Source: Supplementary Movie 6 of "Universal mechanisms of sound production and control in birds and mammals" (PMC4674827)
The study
The authors mount the isolated vocal organ (syrinx) of several bird species in a chamber, drive it with controlled bronchial and air sac pressures, and use high-speed imaging, sound recording and electrical contact measurements to study how it makes sound.

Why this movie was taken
It is the zebra finch (Taeniopygia guttata) example. The syrinx is lit from behind (transillumination) so the inner contours of the medial labium (ML), a vibratory tissue, can be seen. Greyscale; no fluorescent marker. Traced ML contours are superimposed in green on individual images. The thin dark wires are electrodes for micro-electroglottography (printed "μEEG" in the caption), a measure of tissue contact. The caption says left ML; the paper says sound was induced in the right hemisyrinx, so the side is unsure. Transillumination worked only in adult females and juvenile males; this bird's sex is not stated. A title is overlaid at the start. Caption: 2,000 frames per second, slowed 335 times; the methods give 20,000–35,000 for zebra finch, so the rate is unsure. No scale bar is stated.

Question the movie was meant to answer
How does the inner edge of the vibratory tissue move during sound production, and how does its motion compare at different positions along its length?

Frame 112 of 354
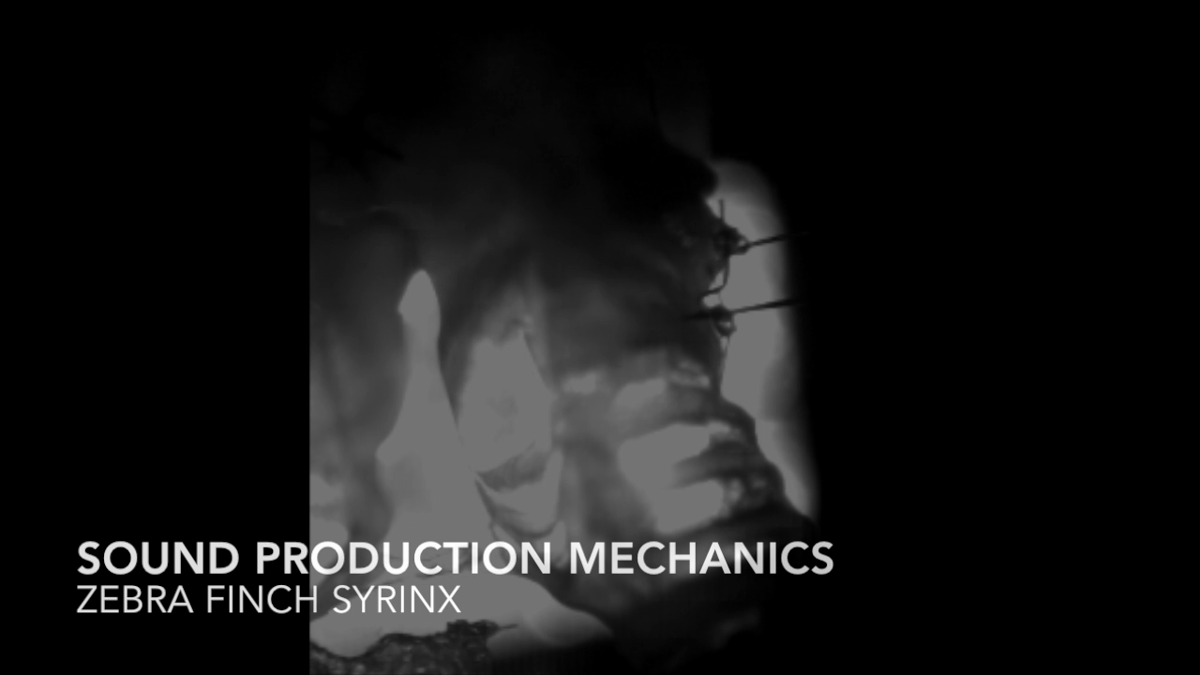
The syrinx sits where the trachea splits into two bronchi, and each side can act as its own sound source. In songbirds generally, each side carries a medial labium (ML) facing a lateral labium across the airway. These are soft cushions of extracellular matrix under a thin epithelium, held by cartilage and bronchial half-rings and positioned by syringeal muscles. Here the isolated organ has no nerve drive, so imposed bronchial and air sac pressures must push the labia into the airway and supply the flow. Any vibration would then come from airflow acting on elastic tissue, as in mammalian vocal folds. The experiment asks whether the ML edge moves as one unit or whether some positions along its length lead others, while μEEG tracks tissue contact.

Thick muscle and cartilage block the transmitted light, and thin walls pass it. The tapering bright area is probably the gap between the bronchi, and the translucent window beside it probably a thin bronchial wall, its dark inner borders being candidates for the ML contour. Dark bands on the outer flank look like half-rings, with two electrodes attached just above them.

One still, with no traced contour yet, cannot show whether the ML is at rest or already oscillating.

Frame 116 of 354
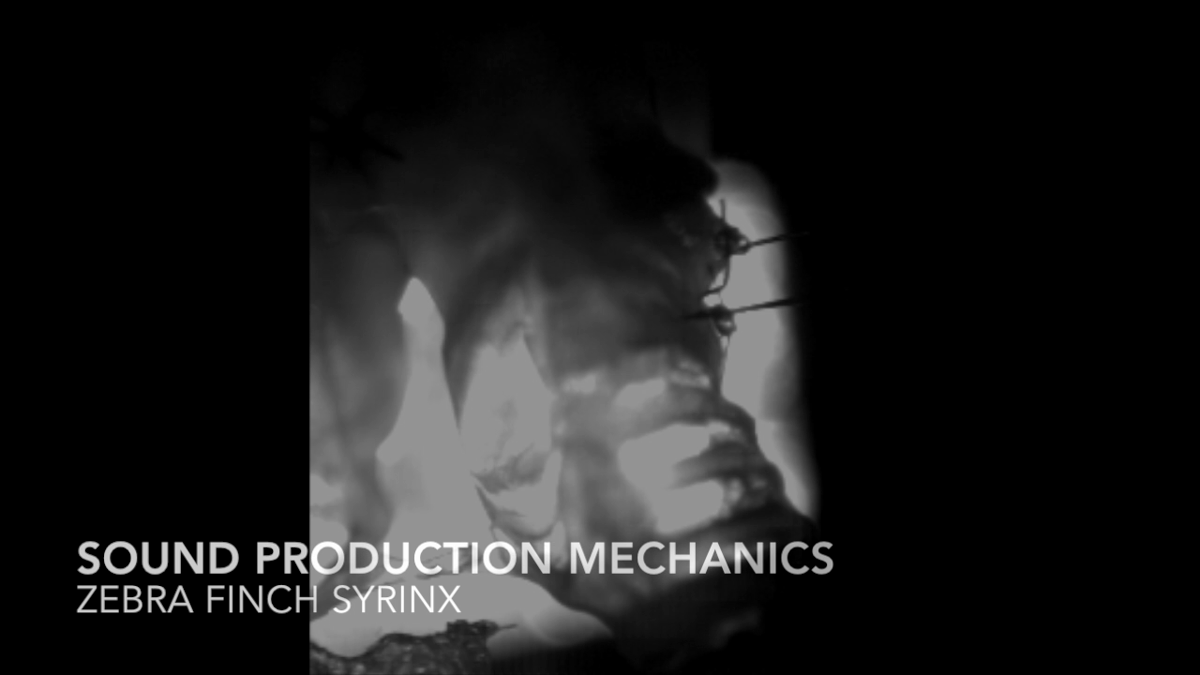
The medial wall of this bronchus, probably including the ML and the membrane below it, is moving, while the half-rings and electrode attachments stay put. The inner, soft side of the syrinx is therefore deforming rather than the whole organ drifting. The interbronchial gap's apex sinks slightly and leans away from this bronchus. Just below it, the dark wall bows toward the bronchial airway, and the upper border of the translucent window changes shape. These shifts build in one direction, with the apex slowing toward the end; the overall brightening is the video fading in, not thinning tissue.

This fits compliant tissue anchored to a stiffer skeleton and pushed by changing pressures across it. If the bowing wall carries the ML, this could be part of a closing stroke, but slow inflation would look similar over so short an interval. A return stroke is needed to show oscillation, and the traced contours to compare positions along the ML.

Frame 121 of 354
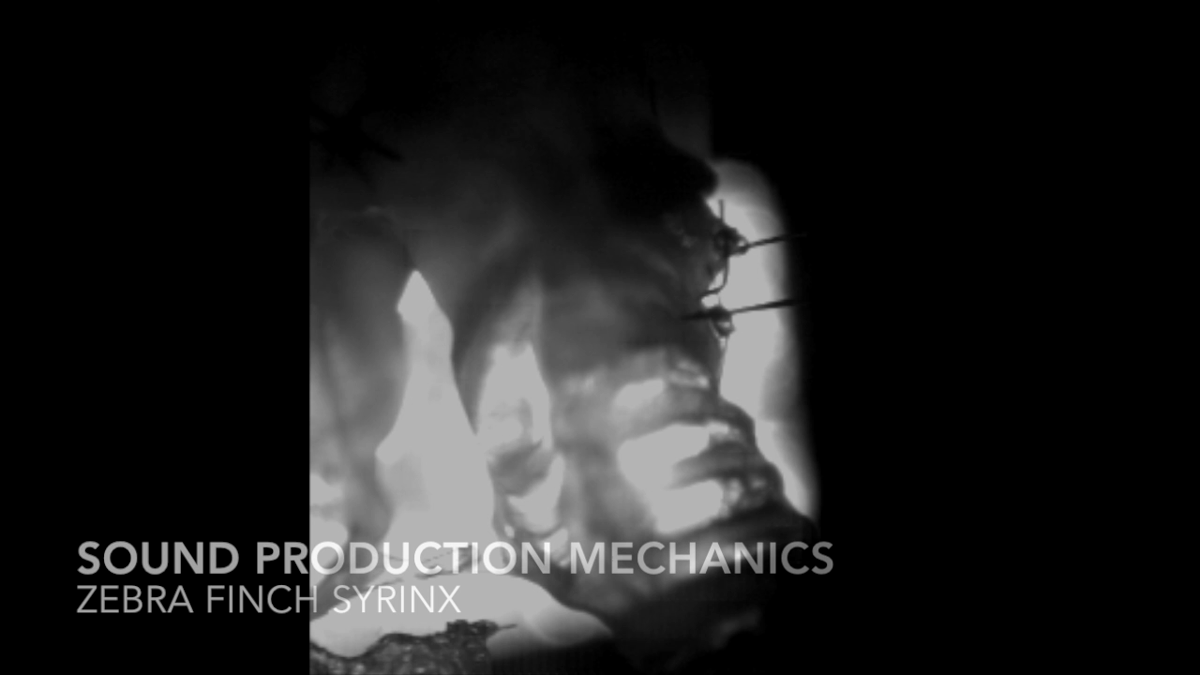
The medial wall of this bronchus is being pushed further into its airway, and its parts are no longer moving in step. The interbronchial gap widens as the wall shifts sideways, while the translucent window narrows from its medial side against an almost fixed lateral border. The upper wall moves steadily, but the lower wall hardly stirs at first and then jumps at the end. The dark folds low in the window shift with it and bunch up, as a thin membrane would when squeezed.

Meanwhile, the gap's apex rises again, reversing its earlier sinking. A reversal at one end while the wall below keeps advancing is hard to explain by simple inflation, and suggests a bending wave or phase lag along the tissue. Pressure, inertia and elastic recoil probably act on each level at different times. Which level of the ML leads remains open, because the lower wall may be membrane rather than ML, and the wall itself has not yet returned.

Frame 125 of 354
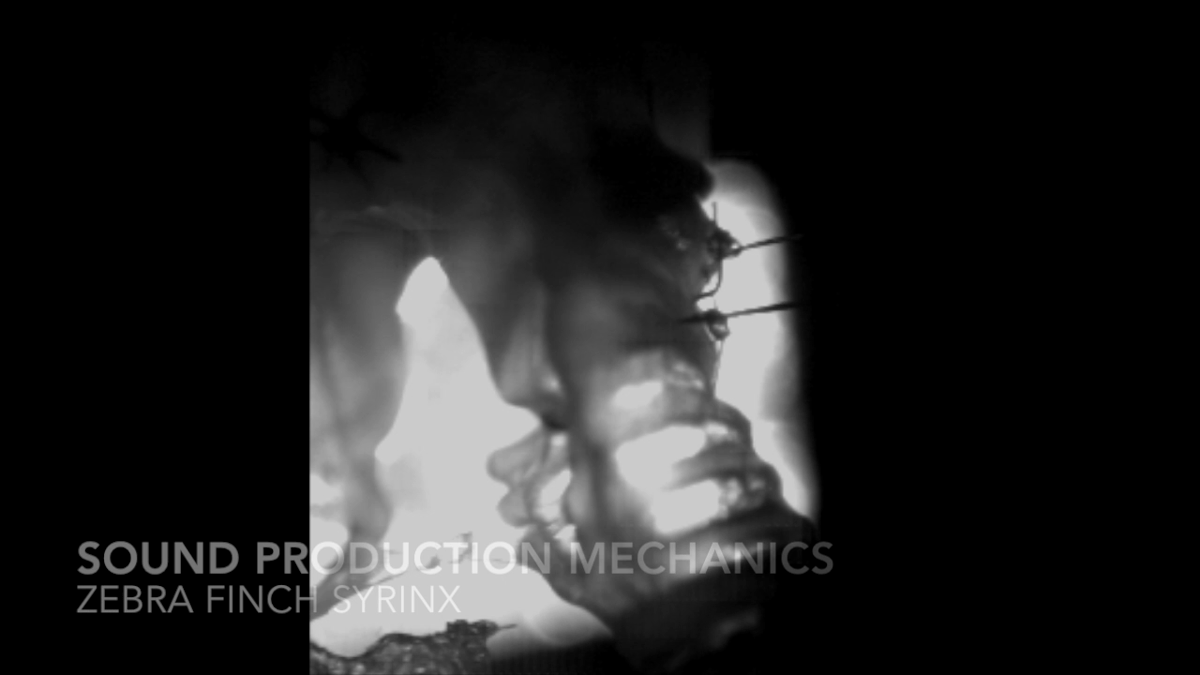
The medial wall is now being driven almost across this bronchus, buckling as it goes instead of moving as one sheet. The upper wall sweeps laterally, and a shallow notch at mid-level deepens into a sharp kink that almost reaches the lateral side. The translucent airway window above it shrinks to a small spot. Below the kink, the thin wall barely advances and crumples into rounded lobes, which stand out mainly because the tissue above has moved past them.

This fits a soft, thick upper wall, probably the ML, carrying a slacker membrane below, whose surplus folds as the wall comes in. What drives the wall in is not shown. Isolated zebra finch syrinxes sound only where bronchial pressure exceeds air sac pressure (PMC7979720), so recoil and a local pressure drop in the narrowing airway are likelier than a steady push from the interbronchial side. The dark kink is probably overlapping layers. The lateral border also darkens and shifts outward lower down, perhaps because it is being pressed, but a projection cannot prove contact or airway closure.

The kink deepens at nearly the same level, so it weakens the earlier travelling-wave reading and favours local buckling. No return stroke has appeared, so pressure-driven collapse and a large closing stroke both remain possible.

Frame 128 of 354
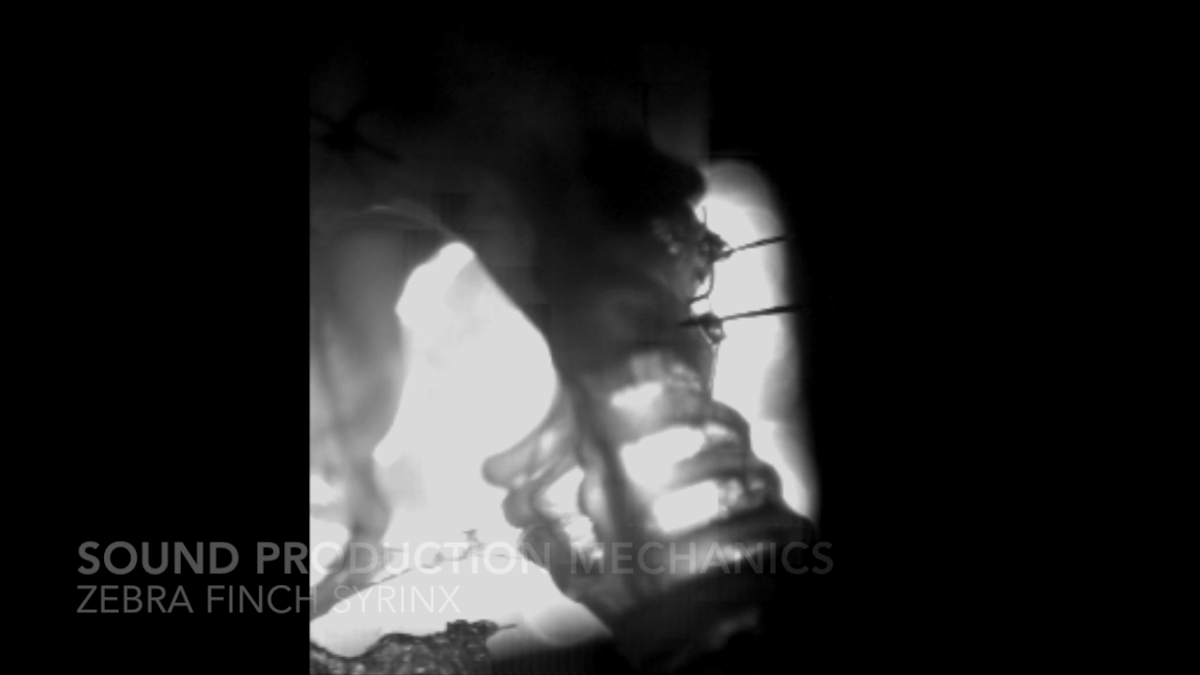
The medial wall has now folded fully into this bronchus, and the mid-level kink is opening into a smooth bulge, as if a soft sheet had been pushed to the end of its slack. The remaining translucent spot above the kink disappears first. The kink then sharpens to a point against the lateral side, and finally the tissue above it catches up and the contour rounds out. Below, the outermost lobe hardly moves, but the membrane joining it to the bulge is drawn into a smooth curve.

The ML probably now lies near or against the lateral tissue. The dark upper bronchus would then be overlapping thick layers, though only μEEG could confirm contact. The electrode-bearing flank tilts inward as the wall arrives, so the lateral side moves too. The opposite bronchus's wall stays still, so either it is stiffer or the driving pressures act mainly here.

The kink was therefore a passing stage, not a lasting buckle. The fold-in since frame 116 has taken only about twelve movie frames, a few milliseconds at most at any of the stated rates. That is too fast for slow adduction and fits the closing stroke of a vibration, although no return has yet been seen.

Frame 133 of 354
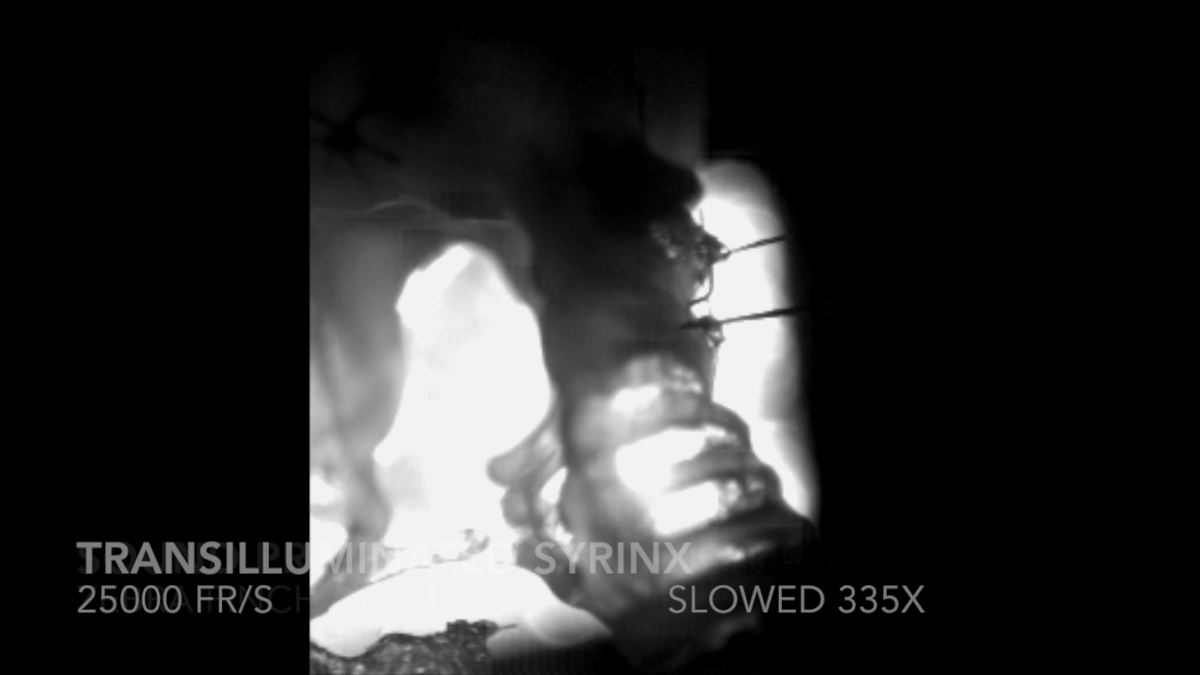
The medial wall is now turning back: its lower part recoils toward the interbronchial gap and the bronchus begins to reopen. The dark wall below the bulge swings medially, most clearly in the second half of the interval. It leaves translucent airway beside the half-rings and squeezes the bright pocket in the folded membrane, while the outermost lobe barely moves.

The upper wall does not follow. Early on, its thick tissue shifts further laterally just below the apex, bending the straight slope into a shoulder. Different levels thus move in opposite directions, with the lower, bronchial side leading. This revives the phase-lag reading and resembles the wave in mammalian vocal folds, where upstream tissue opens first. Bronchial pressure and stored elastic tension probably drive the recoil together.

At the printed 25,000 frames per second this interval lasts about 0.2 ms if each movie frame is one camera frame; the printed 335-fold slowing at ordinary playback would make it about half a millisecond. Either way, so fast a reversal looks like part of a vibration cycle, though one reversal does not establish a period.

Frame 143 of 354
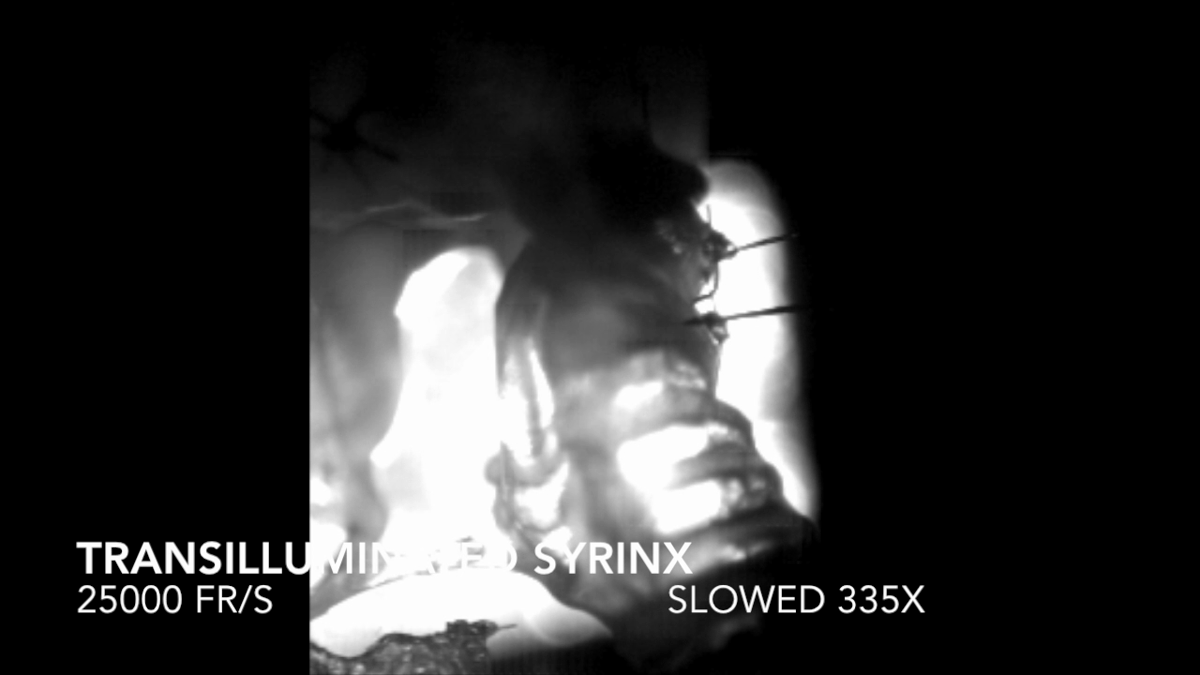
The medial wall now completes its swing back toward the interbronchial gap, and the bronchus reopens from its lower end upward. The lower wall first buckles into a small medially pointing lobe, and the pocket beneath it widens. The upper wall then follows rapidly, straightening as a translucent slit opens above the fold and lengthens toward the apex. The dark fold, probably overlapping membrane, is gone by the end, while the outermost lobe and half-rings stay nearly still.

The upper wall's delay thus became a clear lag, strengthening the case for a wave running from the bronchial toward the tracheal side. In mammalian vocal folds, a similar lag helps airflow feed energy into the tissue. Here, bronchial pressure probably pries the lower tissue away first, with elastic recoil helping, but electrode signals would be needed to show when contact broke.

Closing and reopening have together taken about 27 movie frames. If each is one camera frame at the printed rate, that is just over 1 ms, implying vibration at several hundred hertz. A repeat is still needed to confirm it.

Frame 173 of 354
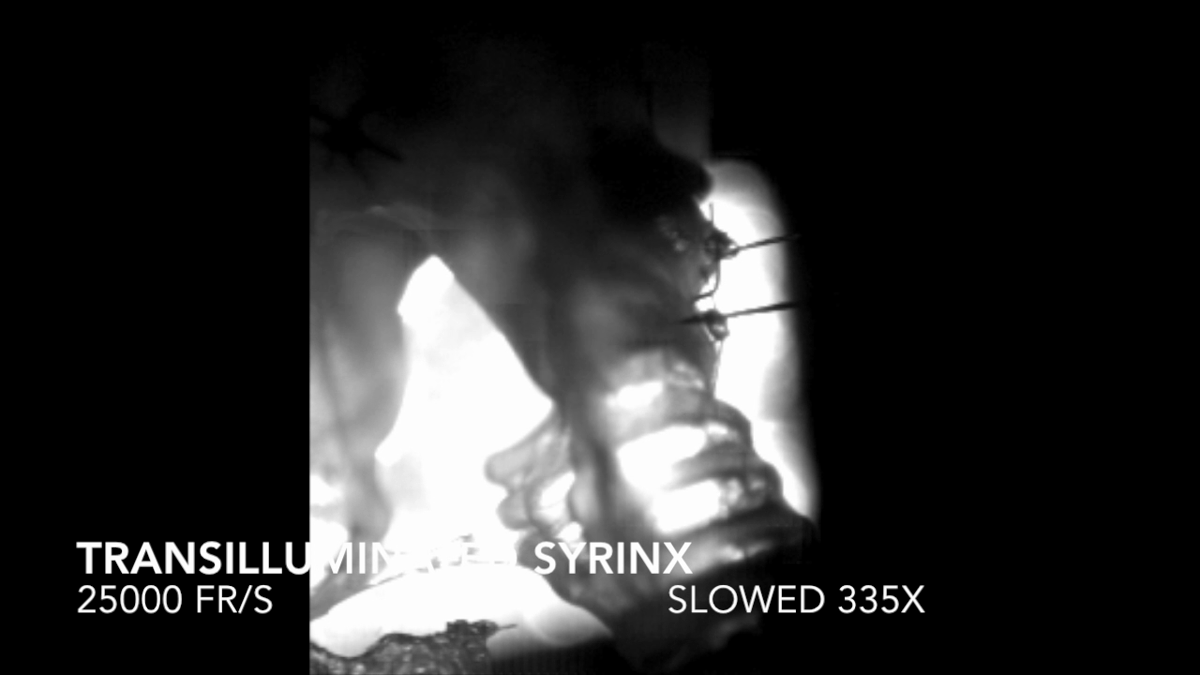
The medial wall has swung fully open, turned around and folded back into the bronchus, repeating the earlier kinked shape and so supporting self-sustained oscillation over slow inflation or collapse. As the bronchus opens, the wall bows toward the interbronchial gap and its lower membrane unfolds, probably approaching taut. The lower wall stops first while the upper wall keeps narrowing the gap's apex. On the return, the lower folds re-form as the mid-level wall moves laterally, before the upper wall is fully displaced; closure then finishes much faster than opening. The lower part thus appears to lead both turns, as expected of a wave travelling toward the trachea.

Membrane recoil and falling bronchial pressure as air escapes probably drive the fast closure, though the pressures are not shown.

The kinked shape recurs after about 47 movie frames. That is about 530 Hz if each movie frame is one camera frame at the printed 25,000 per second, or about 200 Hz if the printed slowing applies at ordinary playback. The higher figure is likelier, because isolated zebra finch hemisyrinxes begin to sound at roughly 310–680 Hz (PMC7979720).

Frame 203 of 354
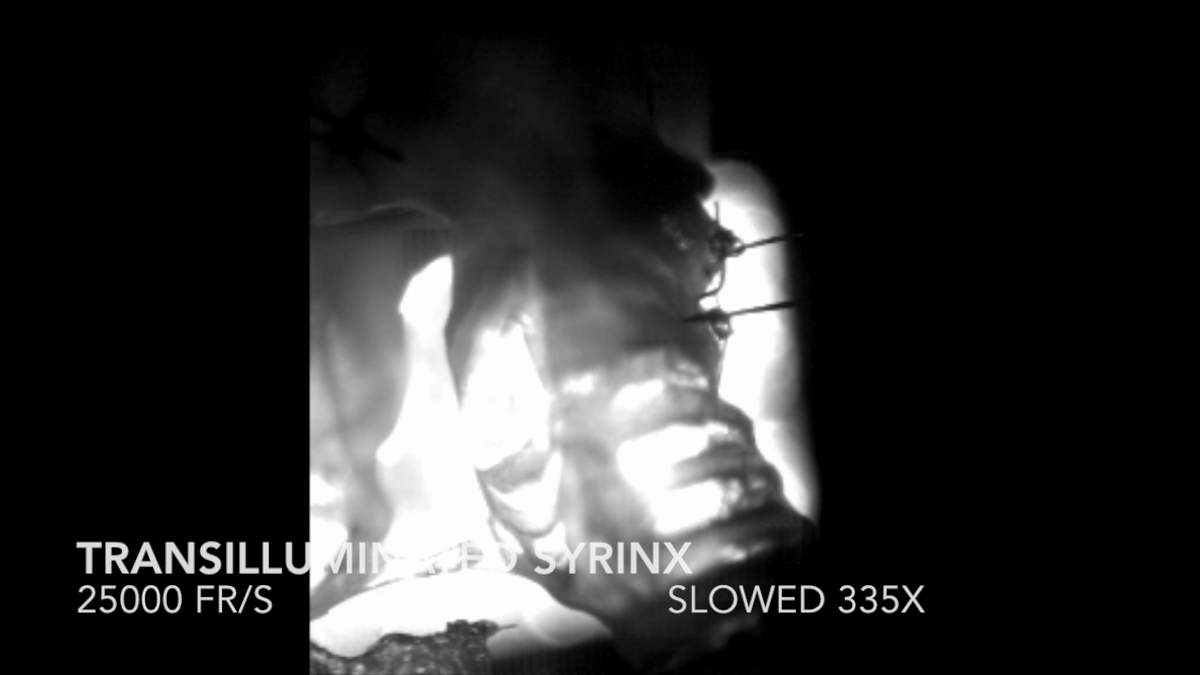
The medial wall has finished closing and is opening again in the same order as before, so the lower-to-upper sequence belongs to the cycle and was not a one-off buckle. The kink first rounds into a bulge. The mid-level and lower wall then turn back toward the interbronchial gap while tissue just below the apex is still edging laterally. The upper wall follows roughly a tenth of a cycle later, and the translucent slit widens into a broad window.

The wall moves fastest soon after the slit appears, then slows. This is what a release driven by bronchial pressure would do as the gap vents and the stretched membrane resists. The outermost lobe, nearly still during closure, now unfolds into a smooth sheet, so the folds are slack taken up each cycle.

In mammalian vocal folds, lower-edge-first opening shapes a converging channel that keeps pressure high while tissue moves outward, feeding it energy. The same mechanism is plausible here, though neither pressure nor contact is shown. The stages recur some 47–50 movie frames apart, supporting the earlier period estimate.

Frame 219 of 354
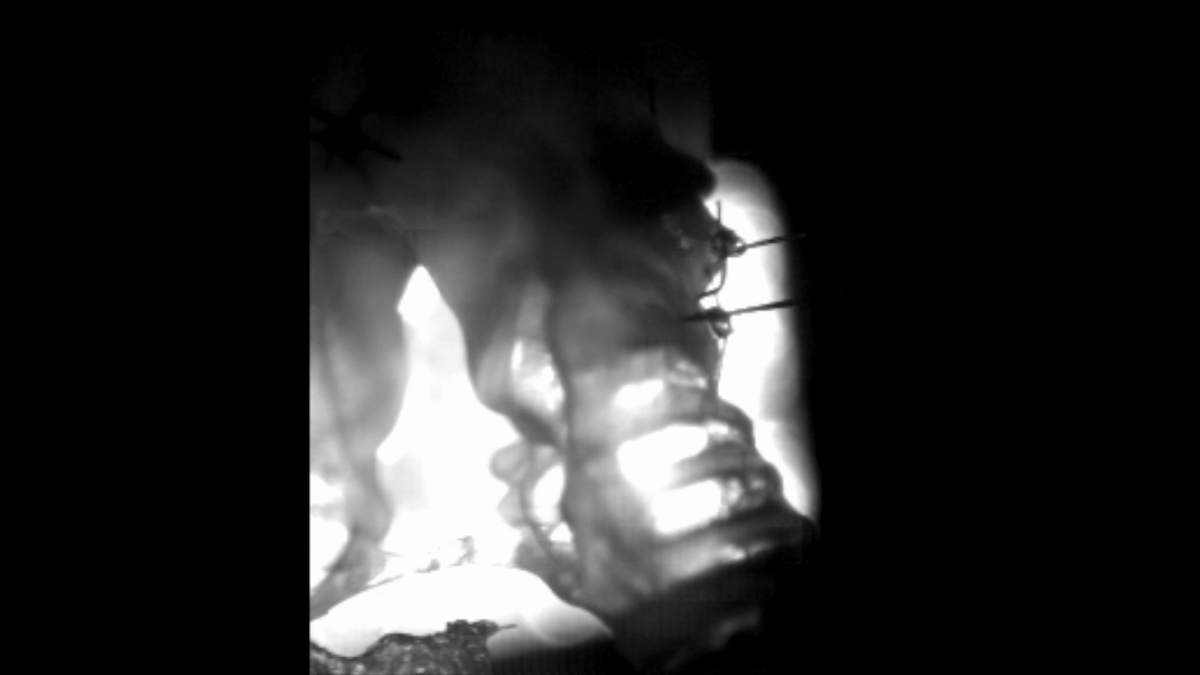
The medial wall lingers near full opening, then collapses into the bronchus in a small fraction of the cycle. For about a sixth of a cycle, some 0.3–0.4 ms if each movie frame is one camera frame, the mid-level wall barely moves while the gap's apex still sinks and drifts away from this bronchus, so the upper tissue finishes opening late. The lower membrane then wrinkles and shifts laterally first; almost at once the mid-level wall sweeps across, the kink and lobes re-form, and the apex rises again.

The dwell probably reflects the stretched membrane balancing bronchial pressure; as that pressure falls, recoil could drive the rapid closure, perhaps helped by airway pressure dropping below that of the surrounding air sac. A dark edge appears along the lateral border, either compressed lateral tissue or the leading contour of the bulging ML, so contact remains unproven.

The kinked stage returns about 49 movie frames after the last, close to the previous interval, supporting a steady oscillation. The apex sank in the same way at frame 116, so the movie probably began with the upper wall finishing its opening.

